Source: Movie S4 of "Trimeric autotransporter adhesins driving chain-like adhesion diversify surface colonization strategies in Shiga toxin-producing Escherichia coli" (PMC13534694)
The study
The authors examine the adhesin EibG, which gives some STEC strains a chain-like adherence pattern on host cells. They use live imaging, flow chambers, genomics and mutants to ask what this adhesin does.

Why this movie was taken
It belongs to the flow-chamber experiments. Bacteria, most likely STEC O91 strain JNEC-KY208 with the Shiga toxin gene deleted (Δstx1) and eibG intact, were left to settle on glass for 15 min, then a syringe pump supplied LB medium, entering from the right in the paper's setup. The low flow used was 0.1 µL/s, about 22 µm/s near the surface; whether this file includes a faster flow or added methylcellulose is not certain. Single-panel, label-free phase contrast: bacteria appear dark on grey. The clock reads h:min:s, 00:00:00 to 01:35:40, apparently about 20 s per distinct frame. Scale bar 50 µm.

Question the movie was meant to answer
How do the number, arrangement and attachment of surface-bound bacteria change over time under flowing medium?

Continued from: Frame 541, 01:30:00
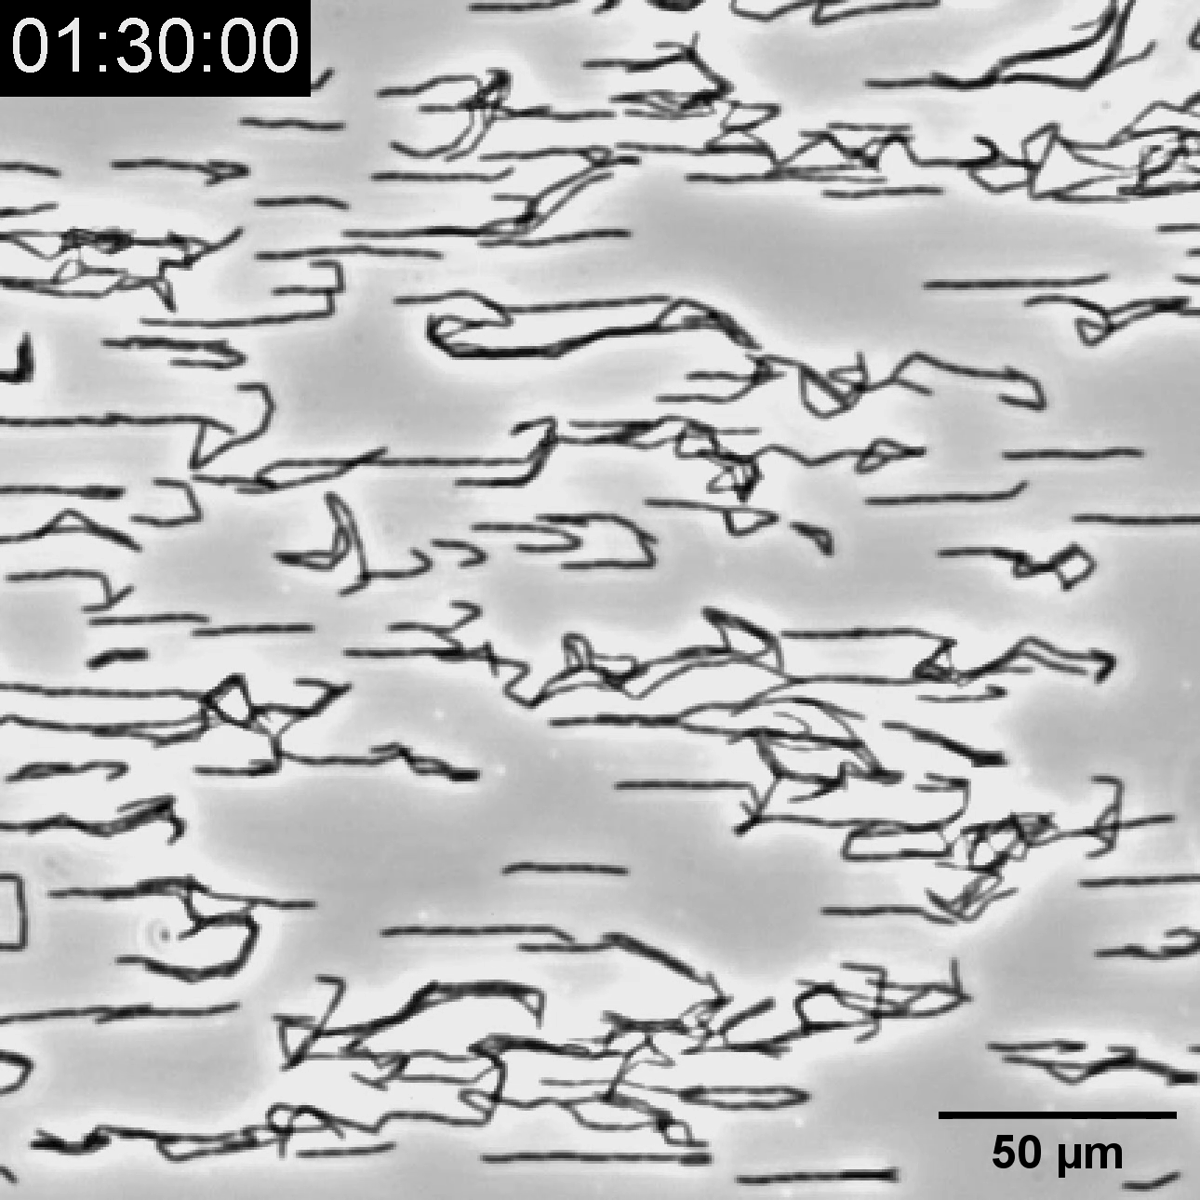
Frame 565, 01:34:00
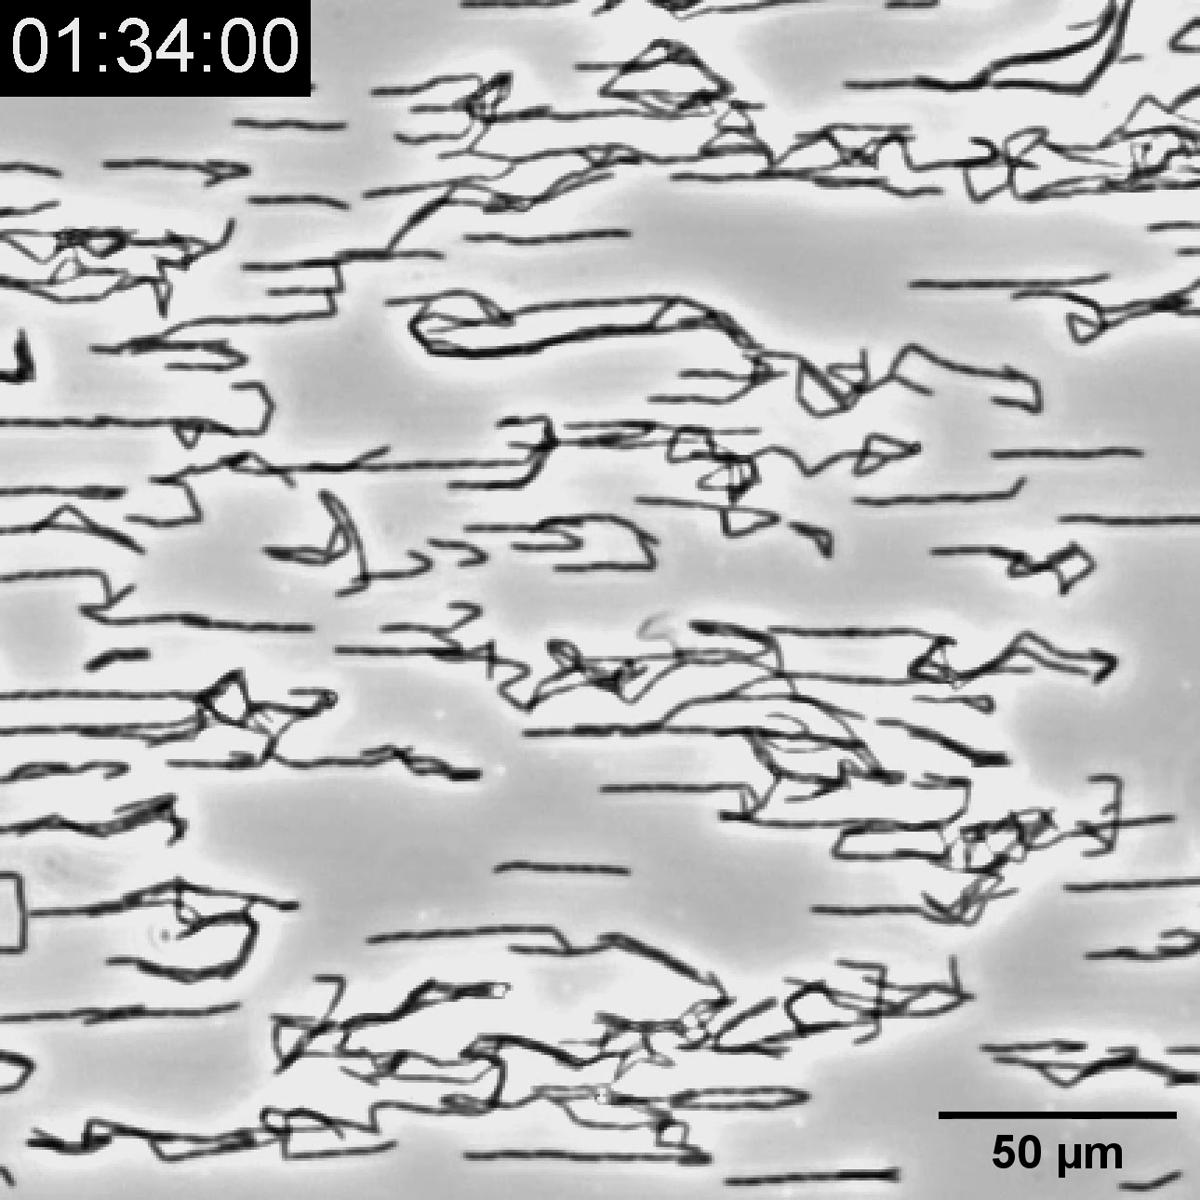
The bacteria keep doubling in roughly 35 minutes (isolated straight chains gain 7–8% in four minutes, mainly downstream), and a brief flow disturbance now shows how they are held. At 01:32:20 chains across nearly the whole field swing their downstream ends the same way, some tips by about 4 µm, and most are back within 20 seconds. About three quarters of the free chains move, yet none shifts its upstream end, and compact folds stay still. Each chain is therefore tethered near its upstream end and otherwise largely free. The cause is not visible; a passing body or an unsteady pump would do. Almost all chains survive it attached.

Some folds also seem to leave the glass. A broad arch in the lower network tucks in its hooked upstream end between 01:30:40 and 01:31:00, later leaving a bright, refractile tip, probably cells tilted out of focus. Between 01:33:50 and 01:34:00, a triangular fold in the central network gives way while a blurred loop appears just downstream, still joined at its base, so probably a lifted segment.

Elsewhere contacts are exchanged: by 01:30:40 a slanting bundle's downstream arm separates from one straight chain and lies on the next. Most mass remains held, so the layer still rearranges more than it sheds. EibG's role in these contacts is untested.

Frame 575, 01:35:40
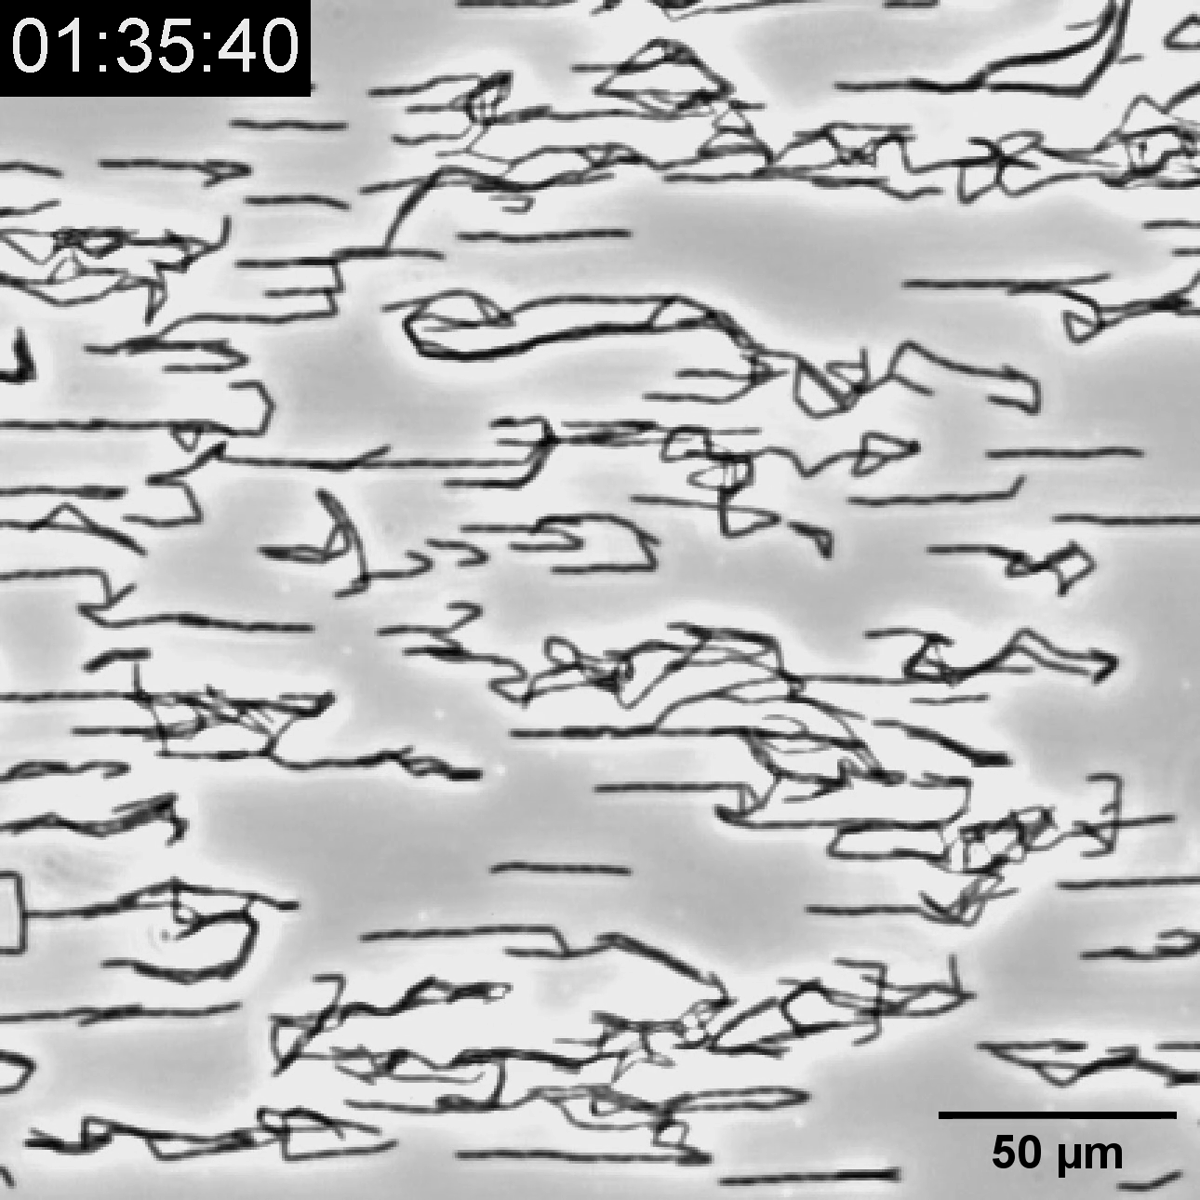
The bacteria keep growing, but within 100 seconds the strained network gives way at several points. Isolated straight chains gain about 2–3%, mainly downstream, still roughly consistent with doubling in 35–40 minutes. Most abruptly, a diamond-shaped fold on a pair of straight chains starts to topple at 01:34:10, and by 01:34:20 it is a crossed lattice bridging its neighbours. At 01:34:10 the downstream tips of several other chains in the downstream half are blurred by movement, just after a loop lifted in the network upstream, so a passing disturbance probably triggered the collapse, and other chains caught the slack.

Two straight chains beside the central network lose roughly 15–20 µm downstream. The first has done so by 01:34:20, and its segment may have folded into the network, where a new spur and knot appear. The second, which had lost its end once before, is cut between 01:35:20 and 01:35:30 with no matching fold, so flow probably removed it. Lower down, a cross-link fails and its chain straightens downstream without leaving. The refractile tip nearby darkens, favouring cells tilted out of focus over loss.

Over 95 minutes, retained growth turns a sparse layer into linked chains and bundles. Links between cells often fail before attachment to glass. Without an eibG mutant, neither hold can be assigned to EibG here.

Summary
These E. coli turn a sparse layer into a chained network by growing, holding the glass and staying joined after division. Single rods, pairs and short chains at 00:00 become long flow-aligned chains by 55:00 and connected folds and bundles by 01:21:40. Several isolated chains lengthen about sevenfold over 95 minutes; doubling stays near 35 minutes throughout. A few drifting segments are caught (22:30, 55:20), but growth supplies most of the mass.

Many chains extend downstream from a hold near their upstream end; a large body drifting over at 43:40–43:50 travels the same way. Flow disturbances expose this hold. At 27:00, 43:30–44:10, 01:24:10, 01:28:20 and 01:32:20, downstream ends swing together while upstream ends stay still. Obstructed chains buckle from about 23:40, and upstream ends fold from about 33:40, probably because drag compresses them.

Cells are shed locally at 22:30. Links break by 01:20:00 and at 01:24:10 with both pieces staying, while segments are probably carried off at 01:26:40, 01:28:20 and 01:35:30. EibG may supply these holds, but this is untested.

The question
Under flow, attached bacteria increase severalfold, mainly through retained growth. Their arrangement changes from scattered rods (00:00, 15:40) to long chains (55:00), then to a folded, interlinked network (01:21:40, 01:35:40). Attachment largely persists: losses are few, even after the disturbances at 43:40 and 01:32:20, although contacts and links between cells fail increasingly after about 01:19.

The movie answers the descriptive question clearly for arrangement and attachment, but only partly for number. Visible chain length across the field rises almost fivefold, less than the sevenfold of isolated chains, because late bundles overlap and some cells are lost. It does not show why cells hold: there is no eibG mutant and the flow is not stated. In a companion movie labelled 22 µm/s, chains tangle without aligning until flow rises to 6.5 mm/s, so drag here was probably stronger than in its slow phase.

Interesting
1. Chains keep their upstream end nearly fixed while growing from about 5 to 33–38 µm, and disturbances swing only the downstream part. The founder's contact may persist while later daughters grip weakly, or drag may peel daughters off. The pattern is certain, the cause is not. Reverse the flow, pulse-label old cell surface and image glass contacts by interference reflection.

2. Links between cells can fail while both pieces stay on the glass (01:20, 01:24). In other work EibG is enriched at poles, joins only EibG-bearing cells into chains, and mutants that cannot chain stick less to plastic (PMC12511318), so one adhesin could serve both holds; local load could then decide which fails. I am moderately sure of the separation. Ramp flow on wild type, ΔeibG and complemented strains; mix two fluorescent strains to separate sister links from new contacts.

3. Folds develop slowly, then collapse within seconds. Some late collapses coincide with a sideways swing of the whole layer (01:24:10), while earlier ones (01:07–01:09) do not. Growth may store strain that a flow waver can release. The timing is clear; the mechanism is probable. Stop growth under flow, apply controlled flow pulses, and compare folding rates.

